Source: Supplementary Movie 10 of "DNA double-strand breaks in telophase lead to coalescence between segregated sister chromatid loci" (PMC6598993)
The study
The authors arrest budding yeast (Saccharomyces cerevisiae) in telophase, after sister chromatids have segregated, using the thermosensitive cdc15-2 allele. They then make double-strand breaks and follow chromosomes, spindle and cell cycle in living cells.

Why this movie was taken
Most experiments use phleomycin, which breaks DNA at random. Here a single site is cut instead, by expressing the I-SceI endonuclease. The site lies next to YEL023C on chromosome V, about 44 kb from the centromere, and can be cut in both sisters. A tetO array beside it (URA3 locus) is bound by fluorescent TetR, marking each sister locus. In the paper's TetR-YFP strains, unbound TetR also shows the nucleoplasm. The signal is displayed in red here; the fluorophore in this strain is not stated in the text available. The first frame looks like an overlay with another image (not explained); the last is red only. Wide-field, single focal plane, one frame per 2 s for 2 min; the file has more frames, so some may be repeats or transitions. No scale bar is visible. This is the third example of such cells.

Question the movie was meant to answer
How do the tagged sister loci behave after a nearby cut in telophase, and does their position or appearance change?

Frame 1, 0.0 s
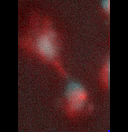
This budding yeast cell is held in telophase with its sister chromatids apart and mother and bud still joined. Normally the kinase Cdc15, in the mitotic exit network, drives full Cdc14 release, mitotic CDK activity falls, the spindle disassembles and cytokinesis follows. With cdc15-2 inactivated, CDK activity stays high and the nucleus stays stretched between the two bodies. That poses a repair problem: high CDK favours end resection and homologous recombination, but the sister template lies in the other body, and I-SceI can cut both copies. TetR bound to the tetO array reports where each chromosome V locus goes, though not whether it has been cut.

Here TetR signal fills both bodies, and the lower one has a compact focus at the flank of its nuclear signal, most likely one tagged sister locus. The upper body has no round focus, but a bright strand of TetR leaves it toward the neck and ends short of the lower nuclear signal. Nucleoplasm in a continuous nuclear bridge should not stop there. The strand may instead be the other sister's array, drawn out as it enters the bridge; in two other cells of this study, tagged loci look linear while crossing the neck. A bulge of nucleoplasm is the alternative. The unexplained overlay gives one mass per body, consistent with segregated DNA if it is a DNA stain. The next frames test whether strand and focus stay put.

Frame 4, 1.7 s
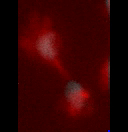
The tagged sister locus in the lower body makes at most a small move: the TetR focus shifts outward by a fraction of its own width and stays on the same flank of the nuclear signal. Chromatin jostles this far within seconds even when uncut, and a locus only 44 kb from its centromere is usually held on a short leash by the centromere's attachment near the spindle pole body. The diffuse TetR around the focus seems to shift slightly too, so the whole nucleus may have moved. The step therefore says nothing yet about a break.

The strand from the upper body still ends before it reaches the lower nucleus, with a dark gap between. It remains a candidate for the other sister's array stretched into the bridge, not yet shown to move. Display contrast changed, so brightness cannot be compared.

One earlier reading weakens: the lower overlay mass extends toward the bridge where TetR is scarce, although free TetR should fill the nucleoplasm. It may not be DNA, or it may have been imaged at another moment.

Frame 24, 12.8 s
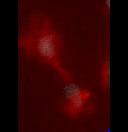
A TetR strand from the upper body advances toward the lower nucleus, probably carrying the upper sister's array into the bridge. Its tip gains roughly a third of the lower nuclear lobe's width in 11 seconds, narrowing the dark gap ahead of it, while a brighter knot forms at its base beside the upper nucleus. A tagged array stretched along the narrow bridge would look like this; nucleoplasm flowing or coming into focus could also lengthen the strand.

The resident locus in the lower body stays confined meanwhile, jittering on the same flank with almost no net travel. Its focus spreads and blurs near 9 s, then is compact again by 12.8 s. That is probably chromatin wobbling, partly through the focal plane; a lasting split or stretch of the array would not have reversed. Confinement cannot show that the DNA is intact.

The overlay masses shrink in both bodies together while the TetR outline hardly changes, so this is more likely the overlay fading than chromatin compacting.

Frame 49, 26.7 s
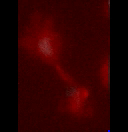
The advancing TetR strand reaches the lower nucleus and begins to part from the upper one, so it now looks like a discrete rod crossing the neck rather than a bridge evenly filled with free TetR. Its tip closes the gap by about 24-27 s, while its knotted upper end moves off the upper nucleus and a dimmer stretch opens behind it. Probably the upper sister's array is travelling through the bridge in extended form, squeezed by the narrow passage or pulled from in front. A travelling bulge of nucleoplasm remains possible.

The resident locus in the lower body keeps changing shape without going anywhere. Its focus is drawn out obliquely around 17-22 s, is compact at 24.4 s, and by 26.7 s is an upright patch at the outer nuclear edge. Ordinary chromatin turning and bending, with defocus, explains such quick reversals.

The rod meets the shoulder where this focus sits, so the locus lies on the bridge-facing side. Clustered centromeres in late anaphase usually sit near the spindle pole body at the far end, so the short leash I invoked earlier is less certain, though no pole marker is visible.

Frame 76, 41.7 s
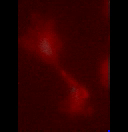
The TetR rod slides on toward the lower body: its trailing end pulls clear of the upper nucleus by about a third of the lower nuclear lobe's width, while its front stays joined to the bridge-facing shoulder. TetR signal also rises in the lower body's share of the cell relative to the upper, as expected if material moves across rather than merely tilting through focus. This is probably the upper sister's array leaving its own body. A faint strand persists behind it, consistent with free TetR in an unbroken nuclear bridge.

The resident locus stays at that shoulder, but its appearance changes. Its focus is compact from about 29 to 34 s, then weakens and spreads along the outer edge; by 41.7 s it barely stands out from a rounded lobe with a faintly brighter rim. It has probably left the focal plane or been drawn out along the nuclear periphery; nearby TetR remains visible, so bleaching alone is unlikely.

The two signals are now close, but touching in one plane is not pairing, and nothing here reports a cut.

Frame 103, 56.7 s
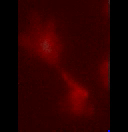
The incoming TetR rod slows with its trailing end still in the neck, while its front pushes into the base of the lower nuclear lobe. From about 50 s a second, inner concentration of TetR appears beside the outer focus, probably the front of the upper sister's array arriving near the resident locus. A bright patch of nucleoplasm could contribute.

The resident locus reappears at its outer, bridge-facing edge, so its array was not lost at 41.7 s. Its focus is faintly back at 44.4 s, compact at 48.9 s and again at 54.4 s, with blurring between. This favours a peripheral locus bobbing through a single focal plane. Progressive resection is a poor explanation for the flicker: in other yeast work it advances only about 4 kb per hour, and loss of double-stranded tetO would not reverse within seconds. The locus may still be cut.

The sister signals have thus probably come close, but they remain distinguishable and the rod is still elongated.

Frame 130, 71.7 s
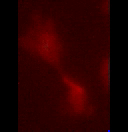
The resident locus and the front of the incoming array probably overlap at the base of the bridge, perhaps a first, brief contact between sisters. The inner and outer TetR concentrations give way to one focus by about 59 s; it is compact and brightest at 66-67 s, and stretches obliquely by 71.7 s. No separate outer focus is left, so the resident has either moved inward to meet the rod or faded out of focus while the rod's front brightened. In this study broken sister loci can come together in telophase, but one overlap in a single plane cannot establish pairing.

The rod behind this focus shortens again: its trailing end, a faint knot, steps toward the lower body at 62-64 s and then stays in the neck. The array is therefore probably still partly extended, not yet gathered into the nucleus. The lobe's outer shoulder flattens as the focus leaves it, so part of that angular outline was probably the array's own signal. A faint strand still joins the rod to the upper nucleus.

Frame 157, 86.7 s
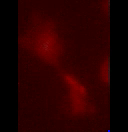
The two TetR signals separate again, so the overlap near 66 s was not stable. A small focus, probably the resident locus, is back at the outer, bridge-facing edge by 77-79 s, compact near 82-84 s and weaker by 86.7 s. Beside it the incoming array persists as a thick, bright rod from the neck to the bridge base; by about 82 s its brightest part equals the outer focus. Transient contact followed by disengagement would give this, although two arrays crossing in depth without touching would look the same.

The rod has stalled: its trailing end stays at nearly the same place in the neck throughout. The extended array is probably held up there, by the narrow passage, by attachment to chromatin on the upper side, or by balanced pulling from both sides. The almost straight line it makes with the outer edge is thus probably array as much as nuclear outline.

The upper body's flickering central speckle is probably residual overlay, not a sister focus.

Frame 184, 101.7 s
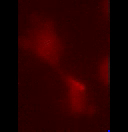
The incoming array resumes its advance and closes on the resident locus. At 88.9-90.6 s the rod still reaches into the neck and shows bead-like bright spots; by 101.7 s its tail has drawn closer to the lower nucleus and its inner concentration sits right beside the outer focus, with their separation roughly halved. The rod is probably relaxing from its stretched form as it clears the bridge. Chromatin recoil once released from the narrow passage, or pulling within the lower nucleus, could do this; the movie does not tell them apart.

The resident locus holds at the bridge-facing corner. Its focus is weak at 88.9 s, compact by 91.7 s and stays compact with slight jitter, so it has probably stayed in the focal plane near the nuclear periphery. A lasting anchor is possible, but ten seconds cannot show one.

The ridge joining focus and bridge base is therefore more likely tetO array than nucleoplasm: it is several times brighter than the faint bridge strand left behind. Both signals brighten as they near each other, yet two peaks remain, so merging is not complete.

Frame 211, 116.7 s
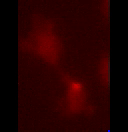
The incoming array gathers up and merges with the resident locus at the base of the bridge, so the two tagged sister signals probably coalesce in the lower body. Two TetR spots are still distinct at 103.9-106.7 s, one at the outer corner and one inward. The outer one weakens by 108.9 s, an oblique patch spans both positions at 111.7 s, and by 115-116.7 s a single compact focus remains, the brightest of the movie. After allowing for bleaching, it stands about twice as far above the nuclear signal as the resident focus did early on, which fits two arrays in one spot better than one locus moving inward, though compaction and better focus could add to it.

The rod disappears as this happens: its last extended part shortens into the focus, leaving only the faint strand toward the upper nucleus. That strand is probably the nuclear bridge proper, with free TetR. The array had stayed linear in the neck for tens of seconds and became a focus only once through.

Coalescence would place sister templates within reach for homologous recombination, but proximity does not report pairing, cutting or repair.

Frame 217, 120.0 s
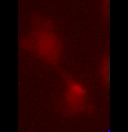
The merged sister signals stay together as one TetR patch through the last seconds, which is compatible with coalescence but too short to call it stable. The focus stays compact until 119.4 s, though those frames look like repeats of one exposure. At 120.0 s it is broader, less peaked and drawn out obliquely toward the outer nuclear edge, without resolving into two spots. The joined arrays are probably turning or stretching on mobile chromatin, with some defocus; an early separation cannot be excluded.

Only a faint strand, probably nuclear bridge, now leads back to the upper body, which shows no focus of its own. Over two minutes a bright linear TetR signal left the upper body, crossed and stalled in the neck, and gathered into one focus with the resident locus. Elongation fits the array being stretched through a narrow bridge. Linking the re-approach to I-SceI would need an uncut control, and proof that the rod is chromatin rather than nucleoplasm would need an independent DNA or envelope marker.

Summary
The budding yeast cell is held in telophase: without active Cdc15, mitotic exit stalls, leaving one stretched nucleus across two bodies. TetR marks the chromosome V loci and the surrounding nucleoplasm. One tagged locus sits at the bridge-facing edge of the lower nucleus. The other is probably the bright linear TetR signal that leaves the upper body. Its tip advances from 0 s and reaches the lower nucleus by about 24-27 s; its tail leaves the upper nucleus at about 24-31 s, slides through the neck, and stalls there from about 64 to 90 s.

The resident focus flickers at 42-57 s. It appears to overlap the incoming signal at 59-75 s, and two signals are distinct again at 77-107 s. They merge by 110-115 s into one compact focus, the brightest of the movie. At 120.0 s it is broader but still single. A faint strand, probably the nuclear bridge itself, remains behind.

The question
Largely answered for behaviour. One locus changes both position and form: it crosses from the upper to the lower body as an elongated line and gathers into a focus as it merges with its sister, which fits the authors' description of this cell. The share of TetR signal in the lower part of the cell rises by about a quarter to a third, and the merged focus stands about twice as far above the nucleus as the resident focus did early on. The resident locus mostly jitters and defocuses, shifting inward late. Coalescence is seen in one focal plane for only about ten seconds, so its stability is unknown. The movie does not report cutting, pairing or repair, and without an uncut cell the movement cannot be attributed to I-SceI.

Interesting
The array stays linear in the neck for tens of seconds and becomes a focus only afterwards. The bridge may be too narrow for a compact locus, or opposing pulls from the two bodies may stretch it. Confidence in the shape is high, in the cause low. Tracking the locus with Nup49 and Spc42, with and without nocodazole and with and without cutting, would separate these.

The sister signals probably met near 66 s, parted, and met again after 110 s. A first contact that failed while part of the array was still held in the neck is a tempting reading, but overlap in depth could mimic it; three-dimensional imaging with two-colour sisters would decide.

The resident locus occupies the bridge-facing edge, although clustered centromeres in late anaphase usually lie near the spindle pole bodies, farther from the bridge. The arm may extend backward, or the pole may be displaced. A centromere marker with Spc42 would test it.

Diffuse TetR in the upper body keeps arm-like extensions throughout, and a faint side patch persists in the lower body. They could be nuclear flares, as seen in other mitotic arrests [PMC10298490], or cytoplasm squeezed around vacuoles. Nup49, Nop1 and Vph1 markers would distinguish them.

